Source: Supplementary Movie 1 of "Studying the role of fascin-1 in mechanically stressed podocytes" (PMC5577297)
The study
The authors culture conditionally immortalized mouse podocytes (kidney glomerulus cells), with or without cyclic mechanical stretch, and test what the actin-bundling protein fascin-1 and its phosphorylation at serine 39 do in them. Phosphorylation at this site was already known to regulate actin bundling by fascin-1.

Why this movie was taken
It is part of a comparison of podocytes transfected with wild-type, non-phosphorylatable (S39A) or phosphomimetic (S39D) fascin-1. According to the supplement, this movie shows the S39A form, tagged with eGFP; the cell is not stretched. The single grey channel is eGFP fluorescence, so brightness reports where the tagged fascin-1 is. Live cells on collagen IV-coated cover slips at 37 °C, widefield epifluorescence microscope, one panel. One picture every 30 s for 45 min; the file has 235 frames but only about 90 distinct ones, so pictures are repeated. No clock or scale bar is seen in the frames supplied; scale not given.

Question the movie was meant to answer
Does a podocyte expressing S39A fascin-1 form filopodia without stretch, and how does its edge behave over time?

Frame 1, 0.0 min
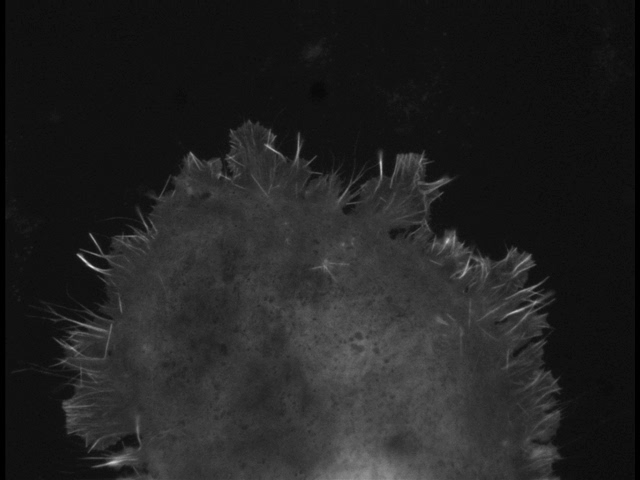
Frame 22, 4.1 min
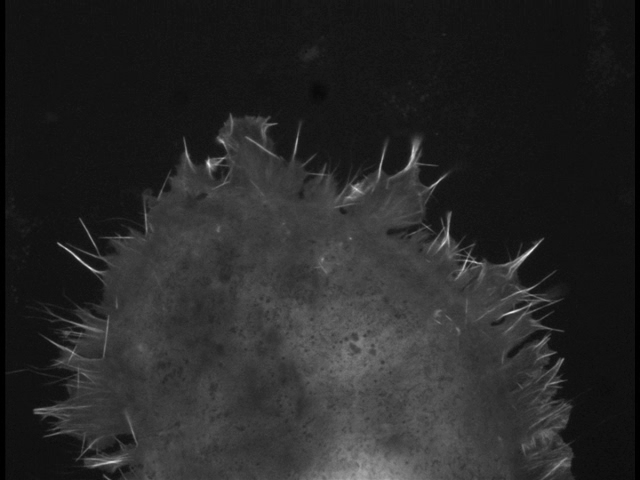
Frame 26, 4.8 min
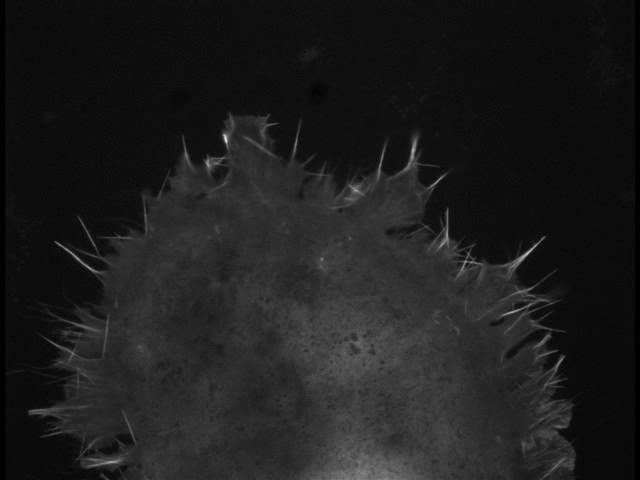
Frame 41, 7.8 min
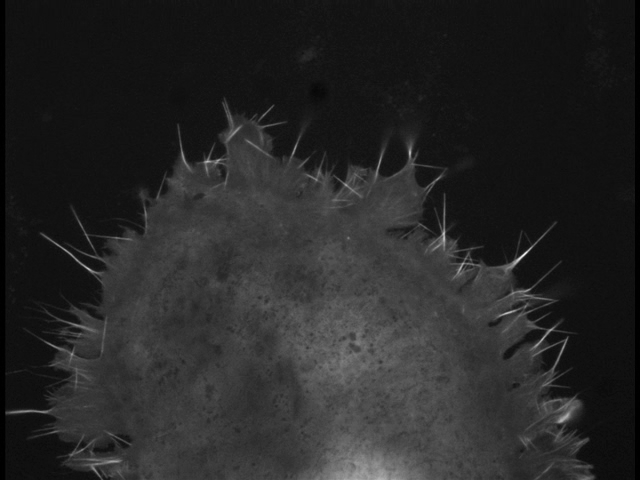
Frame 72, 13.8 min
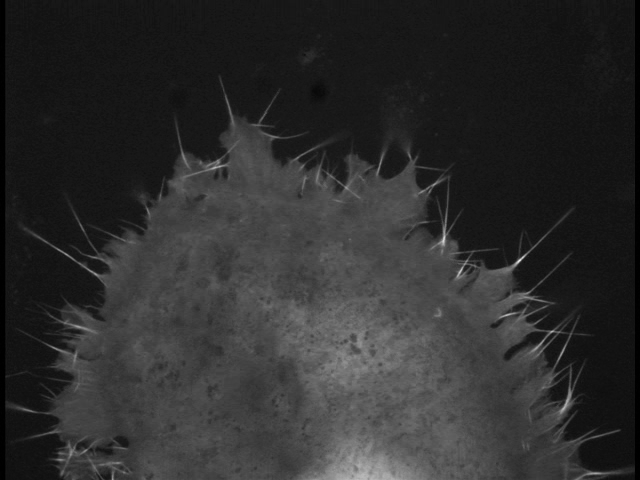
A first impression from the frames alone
Small S39A fascin-1 structures seem to return to the same dorsal sites after long silent intervals. Seen: in the close-ups the curled fold at about 36-37 min lies almost exactly where the star of bundles was at 0 min. The crescent at about 13.8 min lies close to a separate group of hooked bundles that faded by about 6-7 min. Nearby vesicle-like dark spots give a fixed reference. The notes treated these as unrelated transient folds. Inference: the cell may keep persistent sites that repeatedly nucleate or gather actin, such as a patch of signalling membrane, an endocytic or macropinocytic zone, a ciliary or centrosomal region or a dorsal adhesion. Two coincidences in one cell could be chance, and widefield does not give height.

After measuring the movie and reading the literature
One fascin star leaves a dot, later a fold
In one kidney podocyte, a star of protein bundles on the cell body shrank to a small dot that moved with the cell, and about half an hour later a fold grew from almost the same point; most of the other strong early structures did not come back.

This is one cell in one movie, and the count is modest. Of seven strong early fascin structures on the cell body, two were followed at least 3 minutes after they ended by another strong one within 9 pixels. That beats uniformly random positions only marginally (p = 0.049), and does not beat positions chosen nearby (p = 0.29); five did not return. A lower threshold gives seven of fifteen (p = 0.001-0.003), but includes static texture and flickering dots. A test over all pairs is equally mixed. So return is not shown to be a rule in this cell.

The two named coincidences are real as positions. The cell's texture drifts about 7 pixels left and 4-6 down while dust stays still. After correction, the bright end of the 36-minute fold lies 1-2 pixels from the star's early hub lobe, although whole-structure centroids are 9 apart. The 14-minute crescent is 7 pixels from the early hooked bundles.

The "long silent intervals" are wrong for the second site and doubtful for the first. The hooked bundles leave a fragment that stays brighter than 99% of random points until the crescent grows. That place is then dark for the rest of the movie, so it is not permanent. The star loses its arms and shrinks to a dot that moves with the cell. The dot is brighter than 99.7% of random points from 9 to 25 minutes, but only 93.6% from 25.5 to 33, before the fold rises. Unbroken continuity is therefore likely but not proven, and a brightening at 27-29 minutes sits about 8 pixels away.

Focus is an unlikely cause of the star's return, since dark-spot contrast is steady; but some dots brighten together near 28 minutes.

The best reading is regrowth from a remnant: bundles or a fold shrink to a stub and extend again. I put this at about 75% for the second site and 45% for the first, with chance the main rival for the first. What is seen is position, shape and residual brightness. Height, actin content, cause, and the proposed signalling, endocytic or ciliary patch are untested, and cannot be tested with one widefield fascin channel. Several sites argue against a single centrosome or cilium.

The paper uses the movie only for dynamic filopodia. Its enlarged S39A still shows bundles meeting at bright points within the cell outline, without comment. Figures 2, 3 and 5 and the supplement show no recurrence. The nearest opened work is dorsal ruffles that reappear in one place. What remains new is two small sequences in one podocyte.

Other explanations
1. Chance overlap of independent transient folds: about 30% for A, about 10% for B. For: 2 of 7 strong structures returned, p = 0.29 against nearby positions, and the pairs were chosen after viewing. Against: raw-event clustering p = 0.001-0.01, and residual signal at both sites.

2. True persistent site that re-nucleates (signalling patch, endocytic zone, centrosome or cilium): about 18% for A, about 8% for B. For: A returns within 1-2 px of the hub lobe in cell coordinates and is still occupied at 45 min. Against: B is empty after 25 min (8th-12th percentile), 5 of 7 strong early sites did not return, and several sites rule out one centrosome or cilium as the explanation of all. No markers.

3. Focus, gain or compression artefact: about 7%. For: compressed frames, display gain rises, and some dots brighten together near 28 min; B's signal correlates with edge sharpness (0.69). Against: dark-spot contrast is steady, A does not follow it (0.16), and shapes differ at each site.

4. Fixed debris or camera mark: rejected, because the dot moves with the texture and the dust does not.

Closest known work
NEAREST: PMC4289068 (passages read): circular dorsal ruffles reappear periodically at the same position in small regions, typically every 5-6 min. Same: repeated structures in one place on the cell body. Differs: large closing rings in fibroblasts; here small, non-periodic star, dot and fold seen with fascin. Left as new: one star-to-dot-to-fold sequence and one bundle-to-fragment-to-crescent sequence in a podocyte.
- PMC5902610 (passages read): RAB35-induced dorsal ruffles form repeatedly in the same location about every 20 min. Differs in the same ways.
- PMC5316839 (passages read): actin stars with a centre and bundled arms in HeLa cells, also apical. No return at the same site found in the passages read.
- PMC5651867 (passages read): filopodia extend a second time from a retracted tip. Same: regrowth from a remnant. Differs: leading edge, myosin X.
- PMC5708734 (passages read): small cortical actin clusters; no recurrence found in the passages read.
- PMC13200699 (abstract only): microvilli grow from actin on apical clathrin-coated pits; a possible mechanism.

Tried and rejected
- Silent intervals: rejected for B (99.3rd percentile through the gap); unresolved for A at 25.5-33 min (93.6th).
- A general rule that structures return: not supported for strong events (2 of 7; p = 0.049 uniform, 0.29 nearby).
- Low-threshold counts (7 of 15; clustering p = 0.0005): not relied on, because static texture near (364,341) and flickering dots count repeatedly.
- Fixed debris: rejected. Focus as main cause: not supported.
- First global registration on a background patch gave false 40 px shifts; replaced.
- Identity with the stretch-induced actin-rich centre: unlikely; that is cell-scale and without fascin enrichment.

